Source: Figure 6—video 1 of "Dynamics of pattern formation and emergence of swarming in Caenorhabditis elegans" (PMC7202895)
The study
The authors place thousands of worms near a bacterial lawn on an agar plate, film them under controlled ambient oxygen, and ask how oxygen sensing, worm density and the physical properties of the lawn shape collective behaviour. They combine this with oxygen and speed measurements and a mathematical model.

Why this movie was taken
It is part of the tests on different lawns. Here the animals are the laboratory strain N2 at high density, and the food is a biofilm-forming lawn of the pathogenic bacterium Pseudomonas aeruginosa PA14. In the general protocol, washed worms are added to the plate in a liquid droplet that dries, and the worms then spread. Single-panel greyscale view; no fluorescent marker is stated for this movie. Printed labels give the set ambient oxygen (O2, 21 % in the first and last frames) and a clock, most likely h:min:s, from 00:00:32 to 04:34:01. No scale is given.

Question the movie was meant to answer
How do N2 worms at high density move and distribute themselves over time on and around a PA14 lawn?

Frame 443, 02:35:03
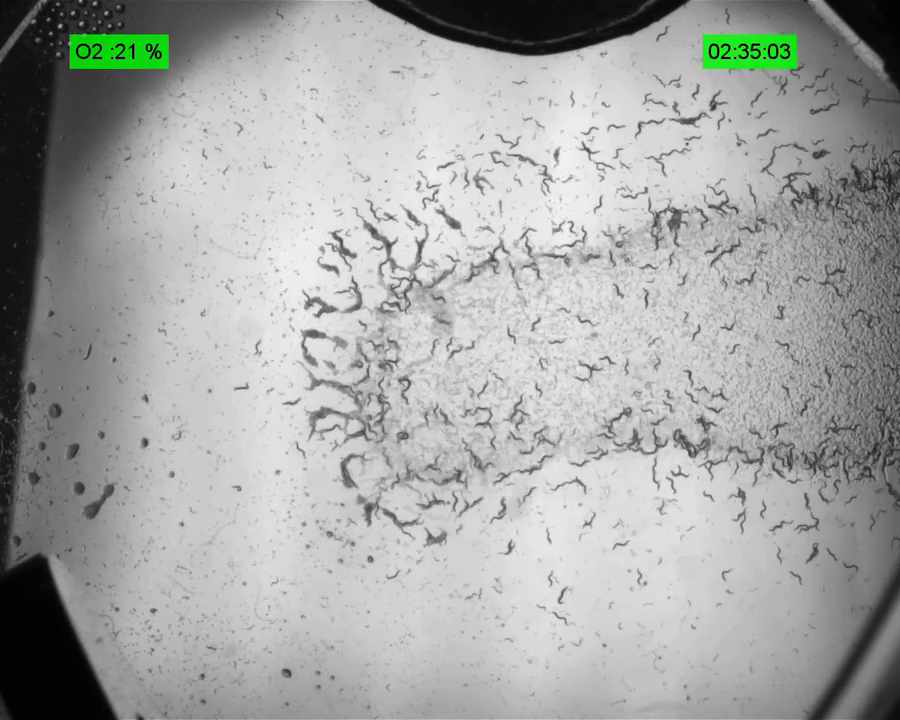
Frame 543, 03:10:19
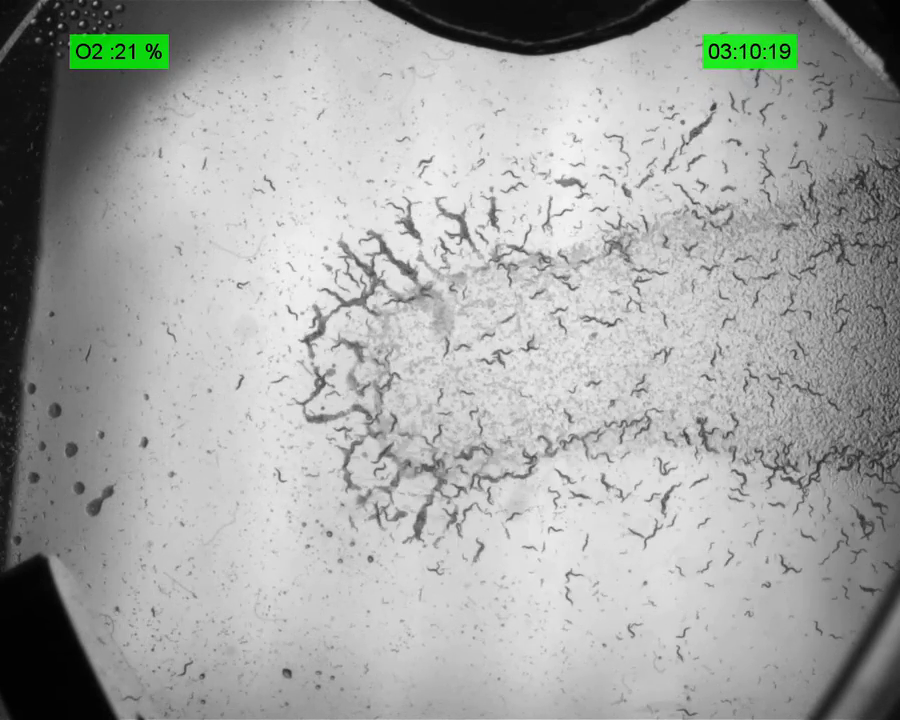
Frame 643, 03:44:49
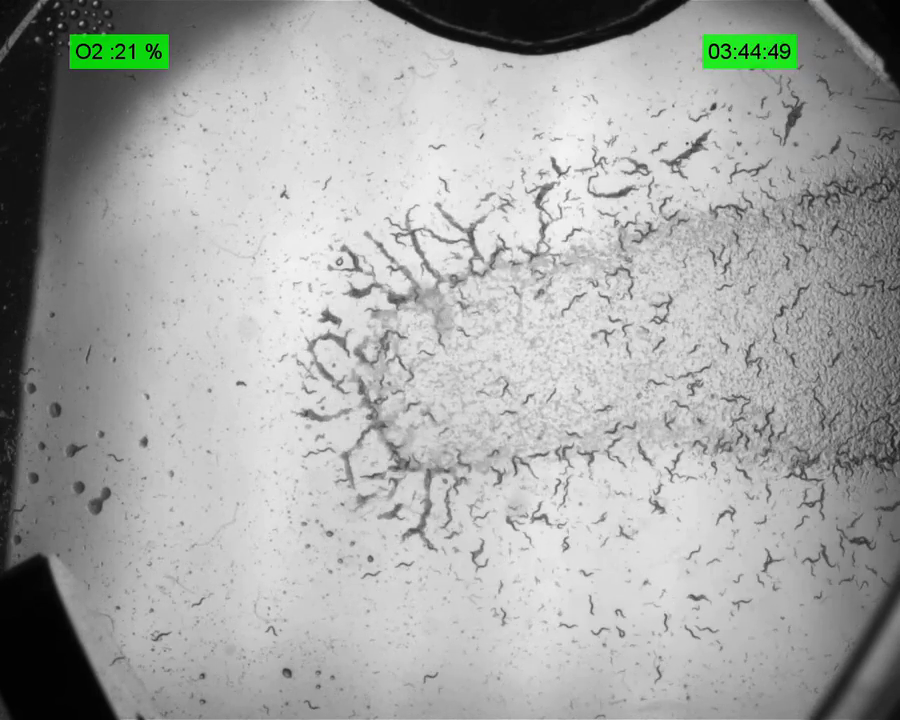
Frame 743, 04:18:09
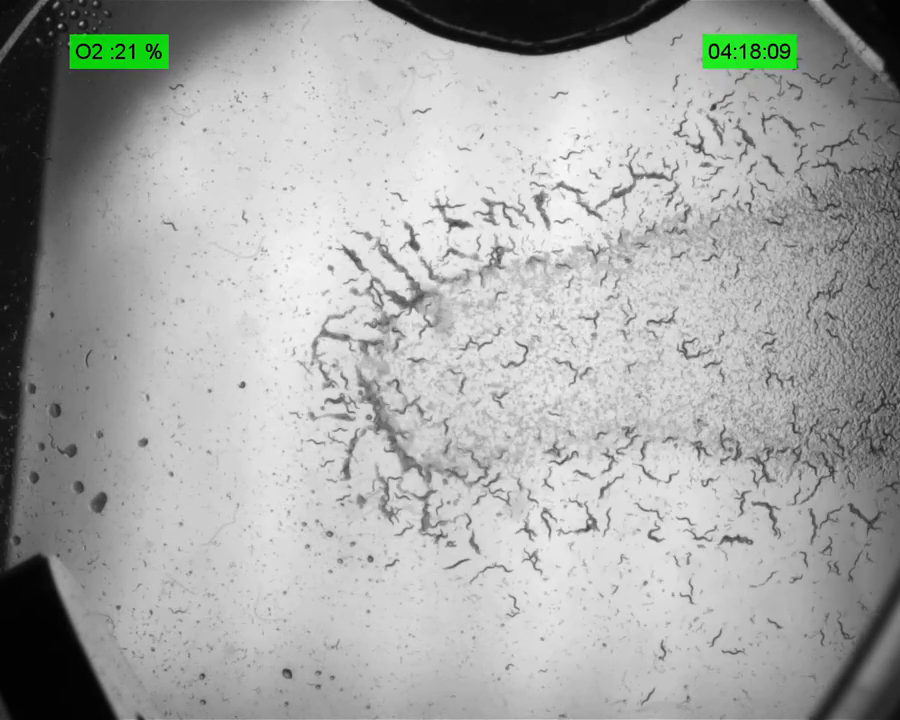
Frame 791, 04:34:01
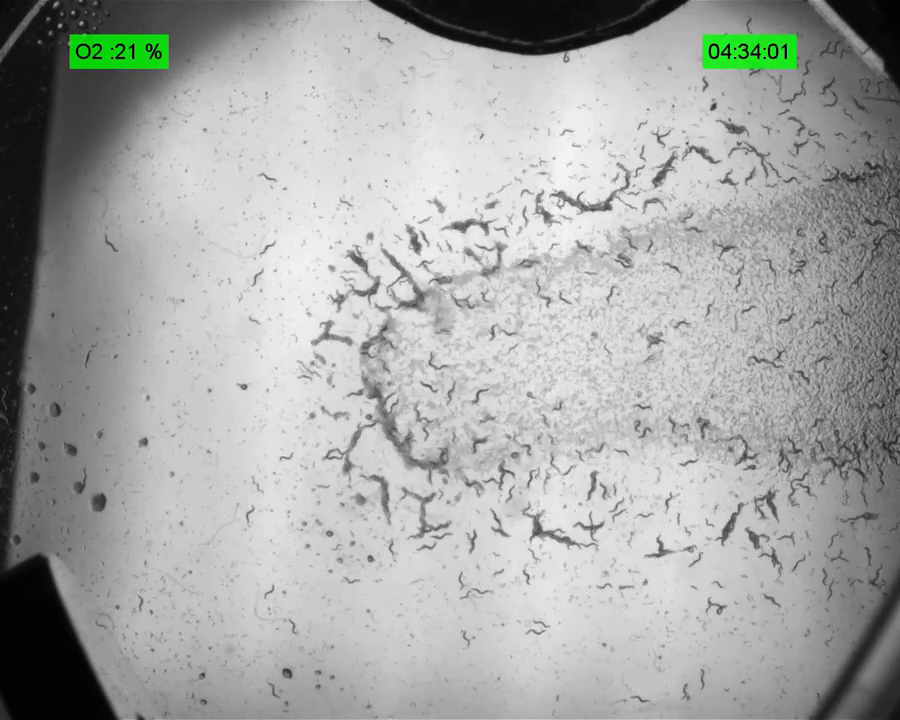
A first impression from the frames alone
Worm spokes recur at the same sites for about two hours although their tips change. Seen: outward cords at this corner appear around 2:14 to 2:30 and two or three roughly parallel spokes are still in nearly the same places at 3:33, 4:03 and 4:26, although tips fork and lengths change; by 4:34 the set is reduced. Inference: something outlasts individual worms at these sites, for example grooves, a moisture line or smeared bacteria. That would be a physical trail memory (stigmergy), in which traffic makes the path that attracts traffic. Slow worms that simply never leave are the main alternative.

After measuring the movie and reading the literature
Worm spokes hold their places for two hours
In one film, three of four finger-like spokes of crowded laboratory worms beside a Pseudomonas lawn kept nearly the same positions for over two hours while the worms in them rearranged, but the film neither shows nor rules out a mark on the surface that would count as a trail memory.

The deciding tests for trail memory, removal of worms with naive replacements and tracking of individuals, cannot be run on this film. What can be judged is whether the spokes stay, and they do.

Seen. N2 worms first mill about the tip of the PA14 lawn in shifting tangles. From about two hours they sort into radial cords outside the rim. At the named corner 3 of 4 spokes, in the only N2/PA14 movie, are present in 6 of 6 consecutive blocks from f377 to f784 and move by at most 9 px, about one spoke width; the fourth is present in 4 or 5. The camera is still. Profile correlation at 30 min is 0.51-0.66 in f569-783 (shifted nulls up to 0.30), only narrowly above the null on the outer line in f385-567, and near it before spokes exist. Across the whole tip, two-hour persistence is weak and, farthest from the rim, no better than the null. Tips are at least as steady as bases, which merge and re-root.

Does the ground remember? Pixels in a cord change within minutes while the cord stays, so bodies rearrange; replacement of worms is untested. A, B and C were never empty late, though D nearly was. Sites that had been cord, then were clear for over five minutes, were taken up again more often than matched sites (25 versus 17 %). That favours memory, but the excess is not secure 15 px or more from a live cord, and the bared agar is only one grey level darker. A faint streak preceded 1 of 4 spokes. I ran no negative control of the re-use test.

npr-1 on PA14 forms standing cords; N2 on OP50 forms drifting clumps with persistence of similar order but no radial spokes. Persistence alone is therefore not special.

The source paper prints these spokes, ringed, and attributes clustering to PA14 cells spreading beyond the biofilm. Its supplement shows bacterial fingers that could be a ready template. Related papers describe capillary bundles, webs on a secreted scaffold, and preferred routes said not to be memory. Left as new is the measured site-holding of three spokes in one plate.

Inferred. The likeliest account is a durable aggregate maintained by its own occupants in a food-conditioned fringe. A bacterial-finger template and trail memory both remain possible; neither is shown.

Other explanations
1. Trail memory: groove, moisture line or smeared bacteria (about 12 % as main cause; a contribution is not excluded). For: sites clear for 5.5 min became cord again more often if they had been one (25.2 versus 17.0 %, difference CI 3.1-12.3 points; at least 10 px from a live cord 17.5 versus 10.3 %, CI 2.0-12.3), matched for time, rim distance and live-cord distance. A faint grey streak lies on the line of spoke B from about 0.9 to 2.3 h, before the full spoke: 1 of 4 spokes. Vacated sites are darker by 1.0 grey level (CI 0.6-1.4). Against: at 15 px or more the excess is 10.1 versus 7.2 %, CI -0.6 to +7.6, not distinguishable from zero; the darkening is tiny against SD 30 in live cords. Limits: one plate, overlapping time windows, thresholds chosen by me, and no negative control of this test on the pre-spoke phase or the OP50 movie. A clear groove or water film would be invisible.
2. Ready-made template of single-layer PA14 fingers (about 15 %). Seen on another, worm-free lawn. For: radial and fixed sites. Against: final sites appear only after about 1.5-2.8 h and bases move. Fingers cannot be seen in this movie.
3. The same slow worms stay in each spoke (about 6 % as a sufficient cause by itself; it can also be part of the best explanation). Untested, since individuals cannot be followed.
4. Drift, debris or stain (about 2 %). Against: checks. For: two tips hold a static grey bead late.

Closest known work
Nearest: PMC7202895 (source; opened): same spokes in a still, with a bacterial-layer explanation. Left as new: only that 3 of 4 spokes at one corner of one plate keep their sites for over 2 h, and that their bases re-root.
PMC13252393 (2026 preprint; passages opened): time-integrated N2 occupancy shows preferred routes and a network imprint beside food, which the authors say is 'not a memory'. Closest in analysis; differs in a moving wave.
PMC12757804 (opened): worm webs keep their geometry for days on an attractive extracellular material; starved worms, visible scaffold.
PMC6379388 (passages opened): bundle networks held by surface tension off food, with changing compartments.
PMC6522220 (passages opened): npr-1 clusters stable while individuals enter and leave; N2 clusters transient on the lawn; no spokes in the passages read.
PMC5253354 (abstract only): furrow stigmergy in bacteria, not worms.

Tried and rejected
Drift and debris as the cause. A visible residue under vacated cords: about 1 grey level, small though its CI excludes zero. The unmatched re-use test gave up to 3.4-fold excess (12.3 versus 3.6 %), but groups differed in rim distance (39 versus 49 px); the matched test replaces it. Persistence as special to N2 on PA14: not supported. npr-1 movie as an erase-and-re-form test: it opens at 1 % O2 with no earlier cord pattern in view. Seven searches found no worm paper on trail memory; absence from this search is not proof. Not run: negative control of the re-use test.

